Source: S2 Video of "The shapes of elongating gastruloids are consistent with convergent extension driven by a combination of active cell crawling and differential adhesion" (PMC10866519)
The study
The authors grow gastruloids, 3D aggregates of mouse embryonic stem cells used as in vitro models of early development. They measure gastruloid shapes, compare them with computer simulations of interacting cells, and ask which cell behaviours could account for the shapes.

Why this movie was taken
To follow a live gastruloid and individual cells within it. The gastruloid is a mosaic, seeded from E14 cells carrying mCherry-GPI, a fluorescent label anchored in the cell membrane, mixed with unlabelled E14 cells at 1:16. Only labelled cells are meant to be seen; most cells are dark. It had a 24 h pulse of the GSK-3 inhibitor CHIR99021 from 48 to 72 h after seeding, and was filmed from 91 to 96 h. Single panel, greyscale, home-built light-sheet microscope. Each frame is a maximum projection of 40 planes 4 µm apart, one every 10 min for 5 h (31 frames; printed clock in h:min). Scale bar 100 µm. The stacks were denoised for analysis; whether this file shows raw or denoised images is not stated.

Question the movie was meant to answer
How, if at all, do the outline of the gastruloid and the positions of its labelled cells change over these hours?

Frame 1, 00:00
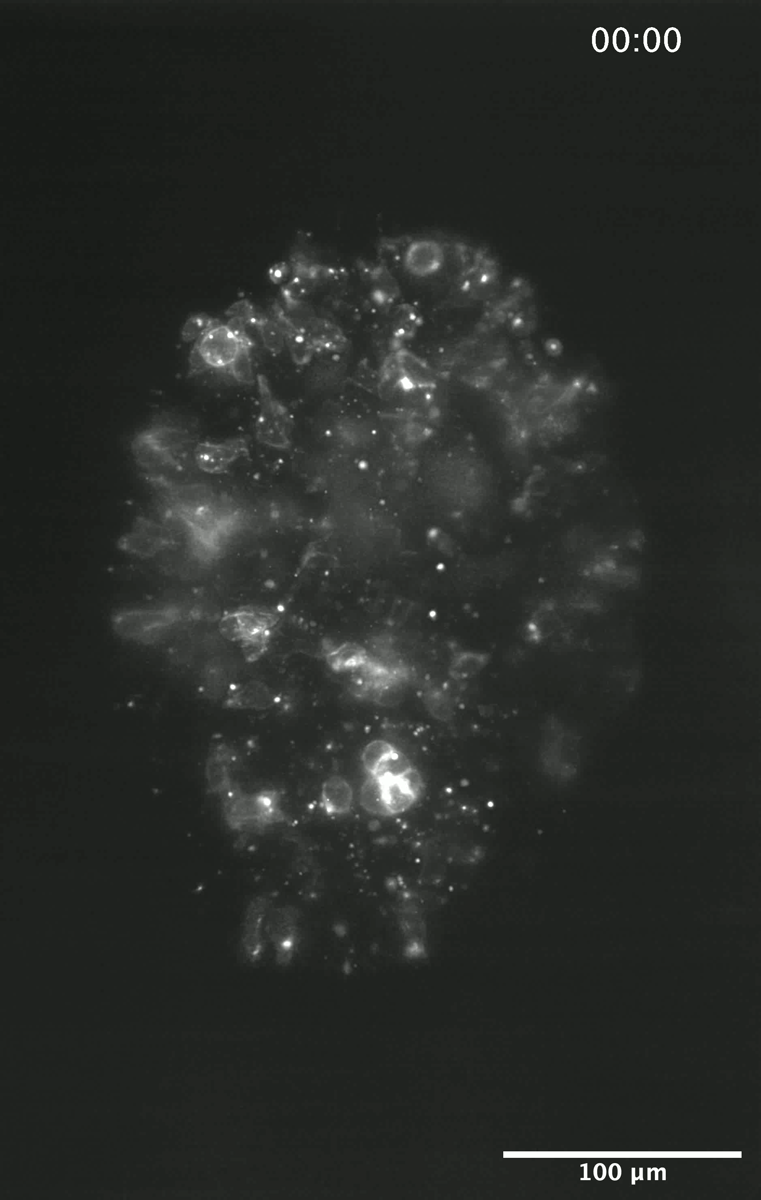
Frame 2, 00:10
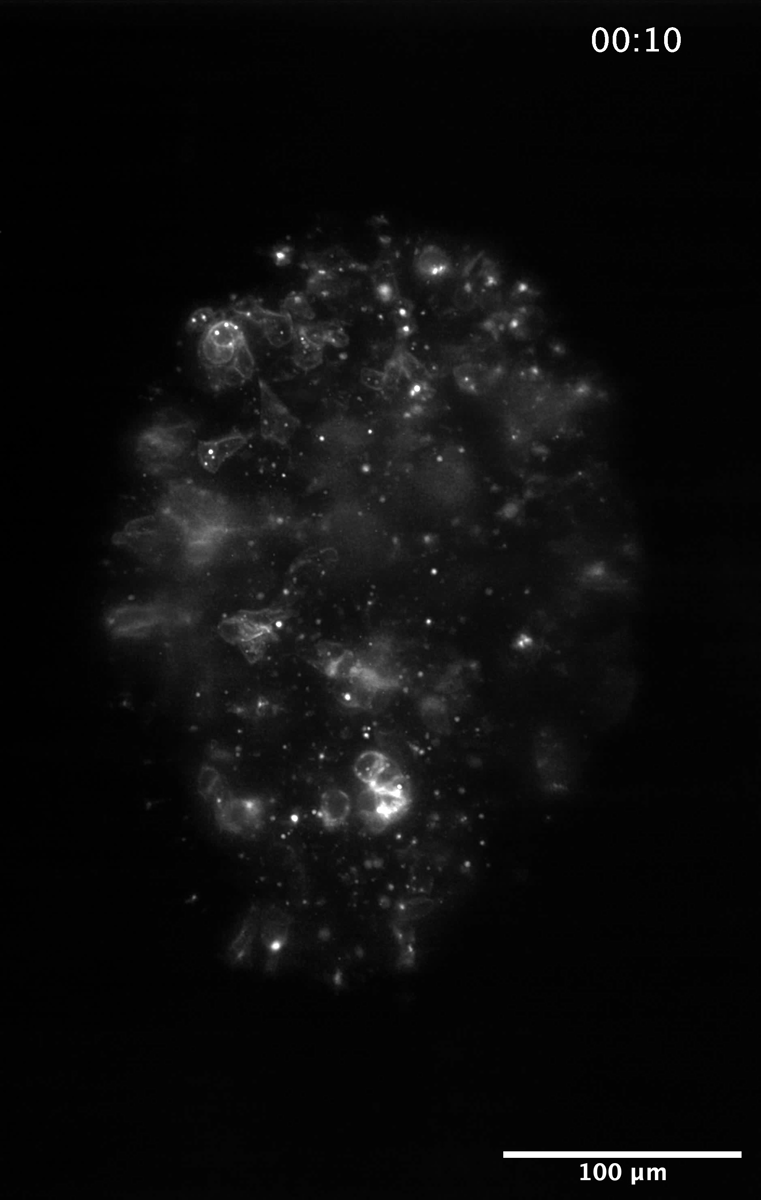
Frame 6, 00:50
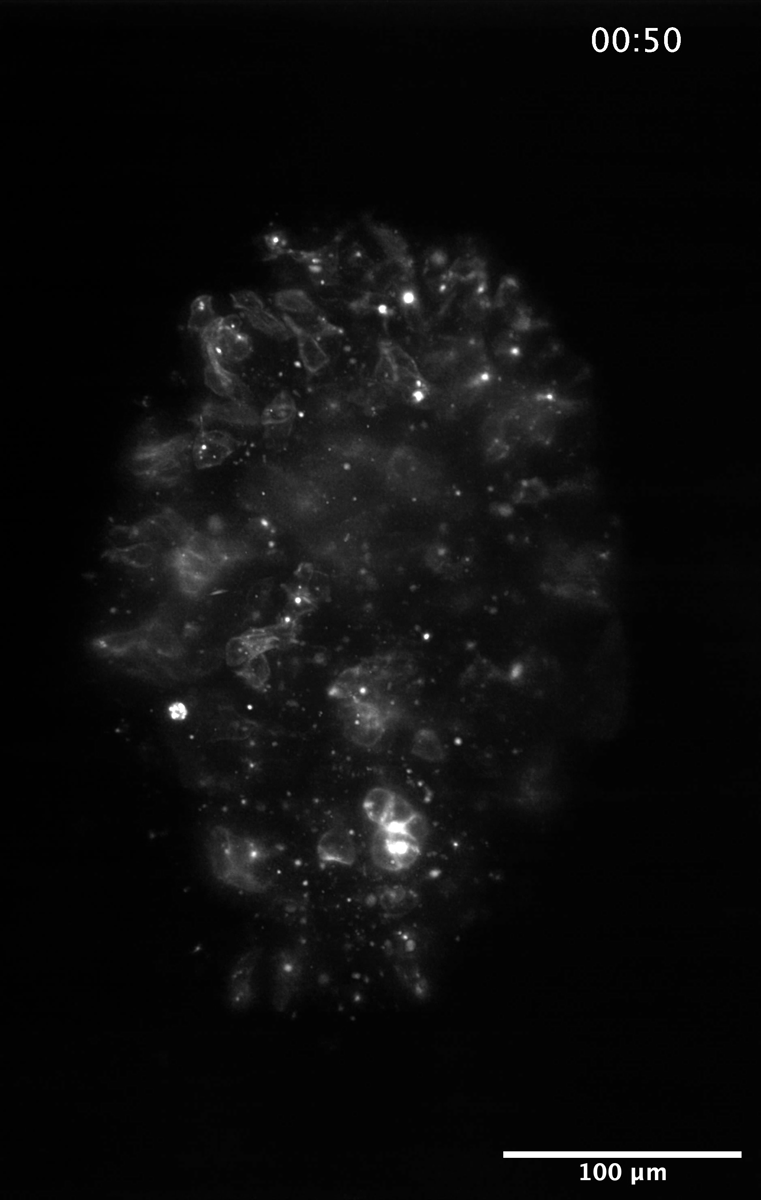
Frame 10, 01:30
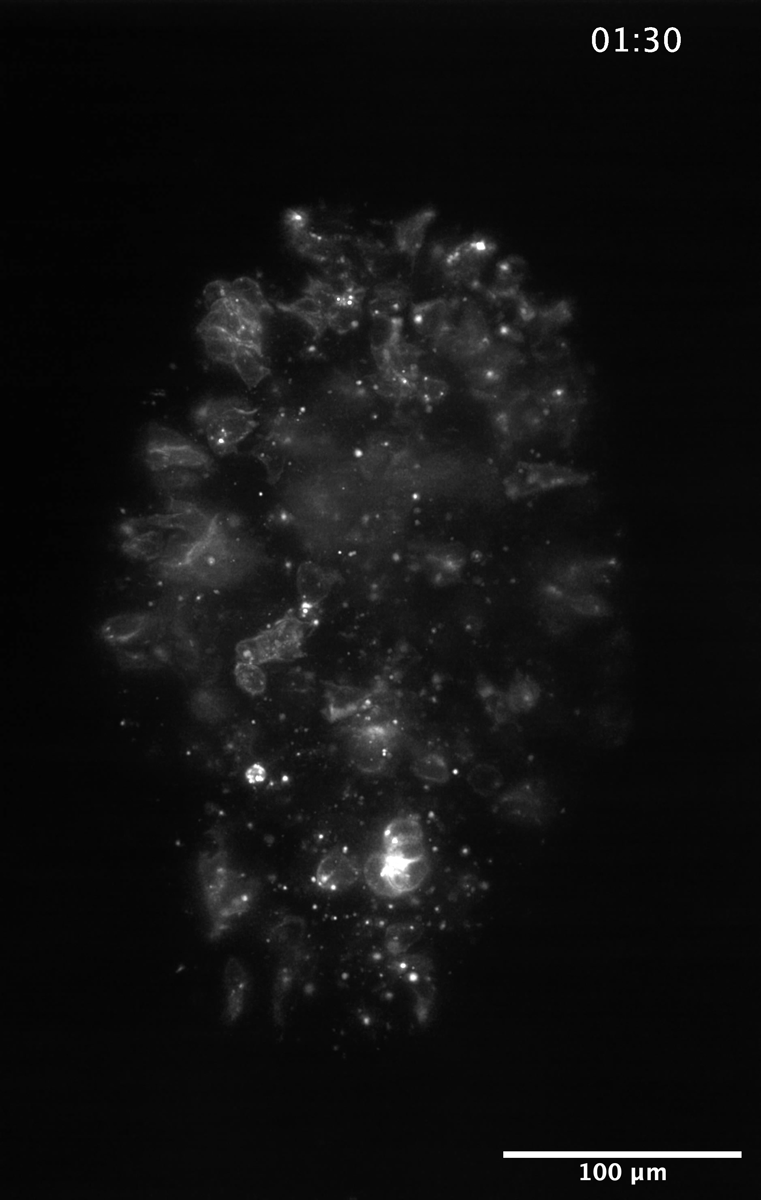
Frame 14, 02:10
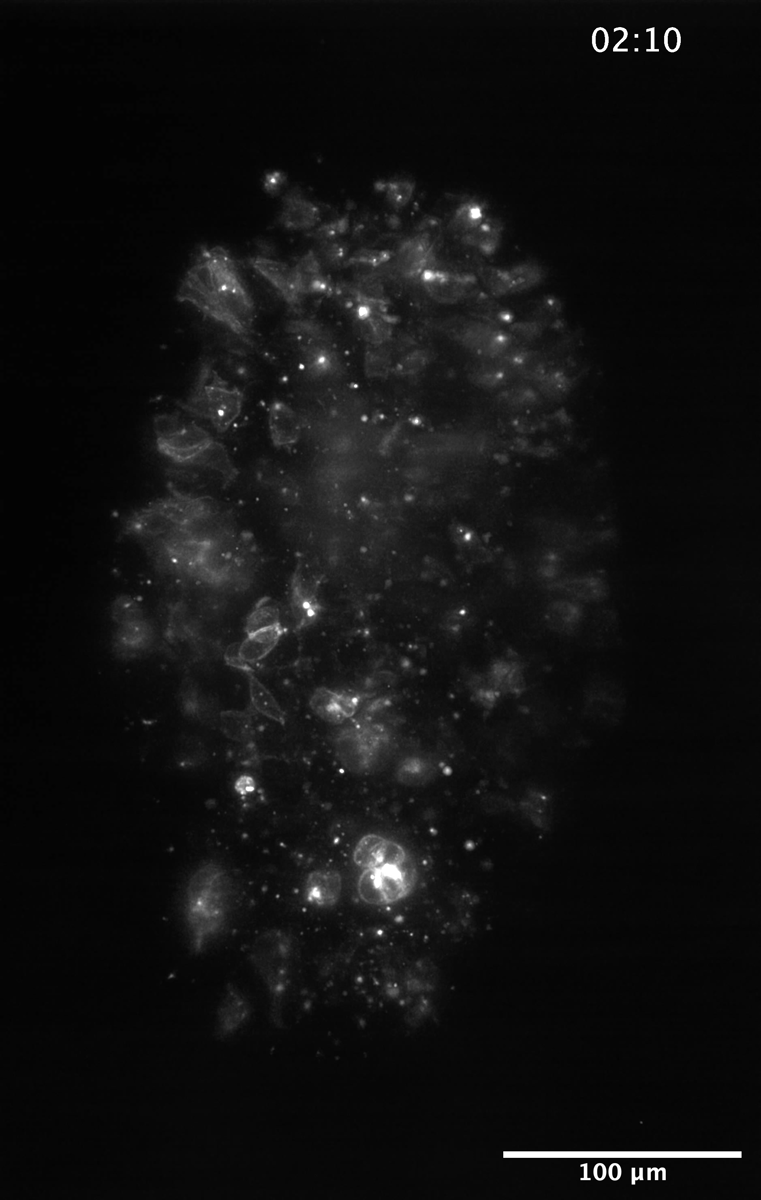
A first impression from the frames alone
Central cells advance past the flanks, and stretch is concentrated inside the body. Seen: over five hours the bright cluster moves about 85 µm tipward and central tip-half cells gain roughly 20–25 µm on both flanks. Mid-body cells shift little, and spacing opens on both sides of mid-body while the end caps lengthen least. Known: from other work cited in the notes, tipward islands with a rearward-moving periphery have been described in gastruloids grown with added factors. Inference: an internal core flow may push the tip outward, which differs from uniform convergent extension or growth confined to the tip.

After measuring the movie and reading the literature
Centre outruns both sides only near waist
As one ball of mouse stem cells lengthens, its ends move apart as fairly stiff caps and the stretch lies between them; where the narrow end begins, the middle of the picture outruns both sides, but a flat projection cannot show whether an inner core is flowing.

First, what could not be tested: the movie is a maximum projection of a single gastruloid, so depth, tilt out of the image plane and repeatability are all out of reach. The cause of any centre-versus-side difference is therefore untested.

What is seen. The gastruloid lengthens as two fairly stiff caps moving apart. The wide end moves about 58 µm one way and the tail 70-84 µm the other over five hours; the bright cluster moves 82-83 µm. Between them displacement jumps from about 6 to about 72 µm over a few cell widths.

At the neck, where the tail leaves the belly, central tissue outruns both flanks in 5 of 5 one-hour windows on each side, whichever cut-offs are used and whether or not in-plane rotation is removed. The pooled lags are 10.8 µm/h on the left [4.7, 18.7] and 7.0 on the right [0.4, 14.9]. Synthetic uniform stretch gives 1 µm/h or less, and an imposed central advance is recovered.

What goes against the first reader. Further into the tail the left flank lags in only 1 of 4 windows, the right in 4 of 4. Over five hours the left tail flank moves 77 µm against the cluster's 82, the right only 32-37 (seen). So a 20-25 µm gain on both flanks is not what the tail shows.

What goes against my own reading, a curved boundary between slow belly and fast tail (0.45). Small lags of the same sign appear at mid-body (3 of 3 windows per side) and at the far cap (3 of 3 left, 2 of 3 right), and the fitted lag does not depend on axial position. A tilt of the body out of plane would do this (0.33), and the paper corrects only for drift and in-plane rotation. A true core flow is least supported (0.12); a sharpness proxy for depth was uninformative.

The source paper already gives the axial part: 14 traced cells, the statement that first- and last-quarter cells moved by about the same amount, and plateaus in Fig 5E. S2, S4 and S11 Figs add no centre-versus-flank comparison. The nearest other paper opened, PMC9033300, reports tipward flow with backward peripheral flow in Activin/FGF gastruloids; here the left tail flank moves tipward.

What is left as new is a projected neck lag in one gastruloid, cause unknown. It would take the z-stacks and further gastruloids to make it a finding.

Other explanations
Pitch out of the image plane, about 0.33. For: an r-squared term independent of axial position, -4.6 µm/h [-7.3, -2.8], with s*r2 not different from zero (-1.6 [-12.4, 3.8]); same sign of lag at far cap, mid-body and neck; about 16 degrees over 5 h would suffice if central features lie some 80 µm off the rotation axis (inference); the paper corrects only drift and in-plane rotation, on maximum projections. Against: sign mixed at -30 to -10 %; no lag on the left tail flank; left-right asymmetry needs something more.
Internal core flow pushing the tip, about 0.12. For: neck lag; precedent in PMC9033300. Against: left tail flank advances with the cluster; tip edge does not run ahead; 'central' in a projection is not 'core'. Sharpness as a weak, unvalidated depth proxy did not separate fast from slow central features (rho 0.03, p 0.81; 0.12, p 0.19; mid-body -0.26, p 0.053), so that null decides nothing.
In-plane rotation alone, below 0.05: 5 of 5 neck windows stay positive on both sides with or without its removal.
Tracking noise, below 0.05: control in a check.

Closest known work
PMC10866519 (source, opened): same movie; reports the axial profile and equal movement of end quarters. Not reported there in what I read: centre versus flank.
PMC9033300 (nearest other paper; opened in passages): gastruloids kept in Activin+FGF with a Chiron pulse; optical flow towards the future tip with E-cad-negative cells flowing backward at the periphery, not seen without Chiron. Same: centre moves tipward relative to periphery. Differs: culture, period before and during tip formation, two-photon imaging, true backward flow; here the left tail flank moves tipward with the cluster.
PMC13752376 (opened in passages): velocimetry of protrusions in laminin-plated gastruloids; no core-versus-surface comparison in the passages read.
PMC12621816 (abstract only): model with outer and core populations.
Left as new: only a projected neck lag in one Chiron-only gastruloid, cause unknown. The source's refs 49 and 50 on gastruloid tissue flows were not opened as such; a search for one likely title found no match.

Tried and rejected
Long patch tracks: 585 of 643 seeds lost; low-correlation ones on the left neck treated with caution. First short-track run crashed and was rerun. Punctum linking gave 4 tracks of 10 or more frames and was dropped. Sharpness as depth proxy uninformative. In-plane rotation as sole cause rejected. My first version said the lag was clear at the neck only and gave pitch 0.25; window counts then showed small same-sign lags at mid-body and far cap, so pitch was raised.

